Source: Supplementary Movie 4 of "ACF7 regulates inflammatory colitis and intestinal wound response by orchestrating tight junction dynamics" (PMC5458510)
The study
The authors delete ACF7, a protein that crosslinks microtubules and F-actin, in a human colorectal cell line (Caco-2) and in the mouse intestine, and examine cell junctions, wound repair and experimental colitis.

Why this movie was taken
It is a photobleaching (FRAP) recording in the colonic epithelium of a live mouse with ACF7 removed from the intestine (floxed ACF7 with Villin-Cre). The mouse also carries mRFP-ZO1 under the villin promoter; this red signal reports the tight junction protein ZO1. A 561 nm laser excites and bleaches mRFP; imaging was on a Leica SP5 with a 40x objective. Supplementary Movie 3 is the wild-type counterpart. Single panel, 42 frames. No clock, scale bar or bleach-region mark is seen in the two frames available; frame interval, scale and bleach position are not stated, and it is unsure whether the first frame is before bleaching.

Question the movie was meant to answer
How does the mRFP-ZO1 signal at tight junctions behave over time after bleaching in living epithelium lacking ACF7?

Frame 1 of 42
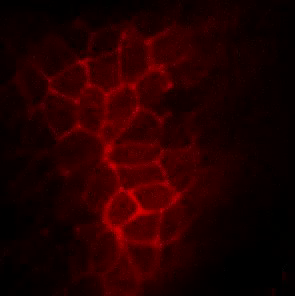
Colonocytes form a one-cell-thick barrier, and near its apex each cell is sealed to its neighbours by a belt of tight junction. ZO1 is the scaffold on the cytoplasmic face of that belt, linking claudins and occludin to perijunctional F-actin. In other epithelia much of the junctional ZO1 is not fixed: it swaps with a cytosolic pool within minutes, partly under actomyosin control. Bleaching mRFP-ZO1 on one junction tests this exchange, since signal can return only if unbleached molecules arrive and bind. Here the cells lack ACF7, so any link it provides between microtubules and junctional actin is missing, which could alter ZO1 delivery or anchoring.

At this moment the epithelium still assembles a connected junctional network: mRFP-ZO1 outlines closely packed polygonal cells, is concentrated where several cells meet, and is much weaker over the cell interiors. Loss of ACF7 has therefore not prevented ZO1 from reaching junctions. The belts fade toward the edges, probably because the curved mucosa leaves the focal plane.

One cell's outline is interrupted, its ZO1 belt stopping at two stumps with a dark patch between them. This may be the bleached site, already hit, but a junction out of focus or a real local loss of ZO1 remains possible; later frames should help decide.

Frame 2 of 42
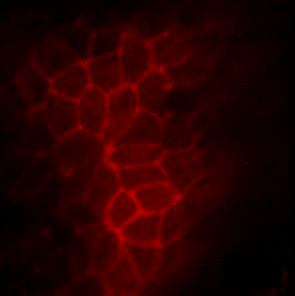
Over this one interval the tight junction network holds steady. The same colonocytes keep the same neighbours, and mRFP-ZO1 stays concentrated along their shared borders and at their meeting points. Signal rises mainly as haze over the cell bodies, most among the lowest cells, while the brightest belts stand out slightly less sharply. That pattern is probably a small focus change as the living mucosa moves, not new ZO1 recruitment, which should brighten belts rather than cell interiors.

The interrupted belt has not refilled: its two stumps still face each other across a dark patch, and no other junction has clearly lost its signal. A gap that stays in place while neighbouring belts remain continuous fits a bleached site better than a passing loss of focus, though the curved edge of the tissue could still explain it. If it is the bleach, unbleached ZO1 has not visibly replaced the bleached molecules there yet. With the interval unknown, this cannot be called slow exchange, or blamed on the missing ACF7.

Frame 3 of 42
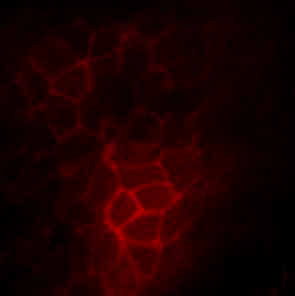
The laser has now bleached mRFP-ZO1 in a patch of several neighbouring colonocytes, so this is the starting point for recovery. In one interval the shared belts at the patch centre fall to about a fifth of their earlier signal and the cytoplasmic haze to just over a quarter, while the cells just below keep nine tenths and do not move. Such an abrupt, regional loss argues against general focus drift or tissue movement. The fluorophore has been destroyed; the unlabelled junction scaffold is probably still there, so the darkness should not be read as ZO1 leaving or the barrier opening.

The bleach is graded. Belts at the patch's margins keep roughly two fifths or more of their signal, so a faint arch at the lower margin and parts of the upper borders are still traceable now, before any recovery could build them.

The first two frames therefore look pre-bleach, and the earlier interrupted belt was probably not the bleach site.

Because ZO1 cannot cross between cells, recovery must draw on each cell's own unbleached molecules, from cytoplasm below the focal plane or surviving belt segments. Bleaching whole outlines may leave little reserve, whatever ACF7 does.

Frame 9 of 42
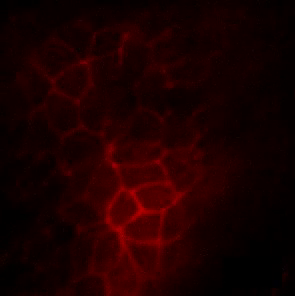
The bleached colonocytes have regained little mRFP-ZO1 over these six intervals. Measured against the unbleached belts, signal along the central borders rises from just over a fifth of its pre-bleach level to a little under three tenths. The cell interiors rise as much, and the central borders stand out hardly better from them. This could be unbleached ZO1 spreading through the cytoplasm from deeper in each cell, or haze from outside the focal plane, but it is not a rebuilt belt.

The curved belt at the patch's lower margin, a thin outline around one cell and the borders at the upper edge can all be followed here. All were at least partly traceable within a frame or two of the bleach and have not clearly strengthened, so they are mainly ZO1 that the bleach spared.

Limited return could mean that junctional ZO1 is tightly held, that each cell has few fluorescent molecules left to supply its belt, or simply that too little time has passed. The cells keep their neighbours and the unbleached belts lose only slight signal, with no sign that bleaching disrupted the epithelium.

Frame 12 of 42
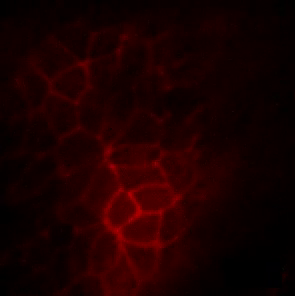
The bleached colonocytes show no further return of mRFP-ZO1 to their central junctions: relative to the unbleached belts, those borders stay at about three tenths of their pre-bleach signal. The small early rise has therefore levelled off for now. The arch at the patch's lower margin, spared in part by the bleach, is still traceable. Its curved top looks a little softer but has not changed by more than it varies from frame to frame, so it shows neither ZO1 loss nor rebinding.

The whole sheet sits slightly to one side at frame 12, probably from motion of the living gut, and individual belts inside and outside the patch soften or sharpen by small amounts with it.

Below, the same cells keep their neighbours and strong belts. They have lost about a sixth of their signal since the start, probably through imaging bleaching, which is far too little to explain the dark patch. Within the bleached cells, either junctional ZO1 is exchanging little over this period or too few fluorescent molecules remain to reveal exchange. The unchanged cell arrangement gives no sign of junction remodelling, but it does not test barrier function.

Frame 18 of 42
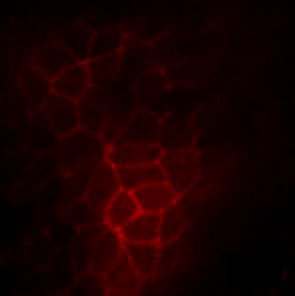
The central bleached colonocytes still lack mRFP-ZO1 belts: their borders stay level at about three tenths of the pre-bleach signal relative to unbleached belts. With the early rise over and nothing added since, little more unbleached ZO1 is reaching these junctions.

The lower margin differs slightly. The long straight side of the arch stands out a little better than in the first frames after the bleach, although unbleached belts are slowly fading. Local rebinding is possible here, because cells at the margin probably kept a larger fluorescent reserve. The arch's curved top and the short side border below it show no lasting gain; the short border sharpens for a few frames to about its level just after the bleach and then softens again, so it was revealed rather than rebuilt.

In the unbleached cells bordering the patch, the lower cross-border sharpens over the same frames. Slight tilting of the apical surface would do this without any ZO1 moving, and could also account for some of the change in the arch.

The cells keep their neighbours and their strong belts outside the patch, so junctions are not visibly remodelling while the patch stays dark.

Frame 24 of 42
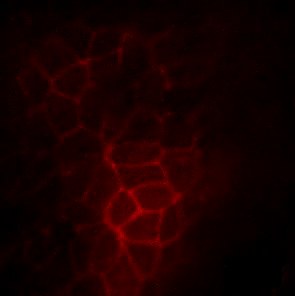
The central bleached colonocytes show no return of mRFP-ZO1 to their belts, and their signal relative to unbleached belts does not move. Signal over the whole field, bleached and unbleached, dips around frames 20 to 22 and partly comes back by frame 24, so these swings come from focus or illumination rather than from ZO1 exchange in the patch.

At the lower margin the arch's curved top softens by frame 24, while its long straight side keeps the slight gain it made earlier. Opposite behaviour along one belt fits a small tilt, but limited rebinding on the long side remains possible.

In the unbleached cells beside the patch, one cross-border sharpens late while belts on the upper left become slightly dimmer. Slight tilting of the living mucosa probably explains this mix.

The bright cells below keep their neighbours and belts at nearly four fifths of their starting signal. They still hold ZO1 at the junction, and imaging bleaching probably accounts for much of the slow decline, but steady belts cannot show whether individual molecules are exchanging.

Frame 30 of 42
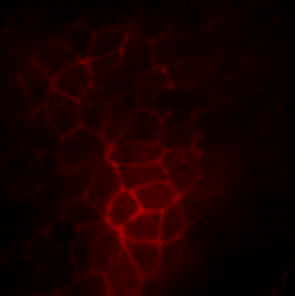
The bleached patch shows somewhat clearer remnants of its mRFP-ZO1 network, but no central belt has been rebuilt. The thin border curving around one colonocyte is easier to see than at frame 24, yet it stands out about as well as it did within the first frames after the bleach. It is therefore mostly ZO1 that the laser spared, seen again in better focus, rather than a new outline.

The side border and two bright meeting points at the upper edge also stand out. The meeting points were bright from the start and only partly bleached, and now hold slightly more signal, relative to unbleached belts, than just after the bleach. Some unbleached ZO1 may be rebinding there, since cells at the patch edge can draw on unbleached parts of their own belts and cytoplasm.

The unbleached cross-border beside the bright group softens over the same frames, so the focal plane has probably shifted, and this could account for the change without exchange.

The most strongly bleached borders, in the middle of the patch, remain at about three tenths of their original level relative to the bright cells, which keep their neighbours.

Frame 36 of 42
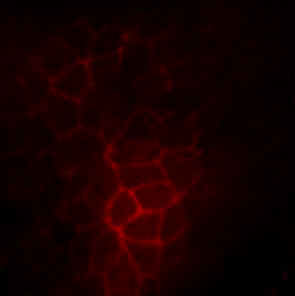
The bleached colonocytes still have not rebuilt their mRFP-ZO1 belts, and the central borders remain level at about three tenths of their original signal relative to unbleached belts. The thin outline around one cell and the side border at the patch's upper edge both soften, as the remnants of a spared belt would do when focus shifts; belts gaining ZO1 should have kept strengthening.

At the patch's lower margin, the curved belt and the long side running down to the bright cells still form a fairly continuous arch at frame 36. It dims for a frame or two on the way and comes back, too quickly and reversibly for ZO1 to have left and rebound in bulk, so tissue tilt is more likely.

The bright cells keep their neighbours, but their belts and cytoplasm have now lost about a quarter of their starting signal. Imaging bleaching probably drives much of this steady decline. It can hide a small absolute gain in the patch, although judging the patch against these cells allows for it and still shows no rise. The lack of visible recovery cannot be read as complete ZO1 immobility, since each cell may have few fluorescent molecules left to exchange.

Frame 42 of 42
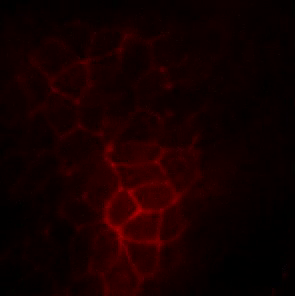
By the last frame, the ACF7-deficient colonocytes at the centre of the patch still lack bright, continuous mRFP-ZO1 belts. Relative to unbleached belts, their borders stand at about three tenths of the starting signal, so only about a tenth of what the laser removed has returned, and cell interiors rose as much as borders. The arch at the lower margin is fainter, in part because the whole field dims, but both its curve and its long side are still traceable. A side border and two bright meeting points at the upper edge remain visible. These margin structures were spared in part by the bleach, and a few have gained slightly, so limited exchange there is possible.

The unbleached cells keep their neighbours, and their belts end at about seven tenths of their starting signal. Part of the last loss comes in one step at frame 37, which suggests a focus or illumination change on top of imaging bleaching. The junctional network outlasts the recording without visible remodelling.

Overall, ZO1 recovery is weak. Tight retention at the junction and a depleted fluorescent reserve both remain possible. In the wild-type movie bleached belts become visible again within a few frames, so the weak return is not simply what any such bleach gives, but timing and further animals are needed before assigning it to ACF7 loss.

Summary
Colonocytes seal their apical borders with tight junction belts, where ZO1 links membrane proteins to perijunctional actin. In these ACF7-deficient cells, mRFP-ZO1 already forms a connected network, strongest at many cell meeting points, in frames 1–2, so ACF7 is not required for ZO1 to reach junctions. At frame 3 the laser bleaches several neighbouring cells: central belts fall to about a fifth of their signal, margin belts to roughly two fifths or more, while the cells below keep nine tenths. Return then requires each cell's own unbleached ZO1 to bind the scaffold that probably survives.

Relative to unbleached belts, the central borders rise to about three tenths of their starting signal by frames 7–9 and then stay level to frame 42. Cell interiors rise as much, and the belts never stand out again. A curved arch at the lower margin and a thin outline around one cell are traceable soon after the bleach and come and go with focus, so they are mainly spared ZO1. Cells keep their neighbours throughout. Unbleached belts lose about 30% of their signal by the end, probably largely through imaging bleaching. Because the frame interval is unknown, no rate in minutes can be given.

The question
After bleaching in living ACF7-deficient epithelium, junctional mRFP-ZO1 shows only weak return: about a tenth of the lost signal at the patch centre, gained early and not resolved as belts. Reference-corrected gains at the margins are also small.

The wild-type movie behaves differently. Its bleach also erases belts and haze across several cells, to about an eighth of the starting belt signal. Yet the belts are visible again within a few frames, and more than half of the lost signal is back by its later frames. This fits published accounts that intestinal loss of ACF7 (MACF1) lowers tight junction dynamics and detaches microtubules from ZO1-positive junctions (PMC8012552). The movies alone do not prove it: each is one field, neither gives a frame interval, and depth, focus and bleach dose may differ. They also do not show whether ZO1 is held more tightly or resupplied less. Low exchange has other precedents, since ZO1 in mouse epidermis had only 11% mobile fraction after five minutes without ACF7 loss (PMC3747223). Timed, replicated recovery curves are needed.

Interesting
First, the signal over the cell interiors also differs. In wild type it jumps from about a sixth to two thirds of its starting level in one interval; here it only creeps from about three tenths to four tenths. ACF7-deficient cells may have less mobile cytoplasmic ZO1 to resupply the belt, but out-of-focus haze and unequal frame intervals could do the same. Confidence is low; bleaching cytoplasm and belt separately, with z-stacks, would test it.

Second, the two meeting points at the patch's upper edge and the long side of the lower arch gain slightly relative to unbleached belts, while the centre does not after its early rise. Cells at the edge may have kept more unbleached ZO1. Confidence is low; bleaching single vertices and borders of one cell would show whether recovery scales with the reserve left.

Third, one belt's gap is present before bleaching and remains at frame 42. It could be a local lack of ZO1 or a border dipping out of focus; occludin and actin staining, plus a luminal tracer, would help.

Fourth, several cells converge on a thick, persistent ZO1 accumulation at the patch's lower left, beside a tiny outline at frame 1. This might be a narrow goblet cell apex, an extrusion site or a stable rosette; mucin and cleaved caspase-3 staining would distinguish them.

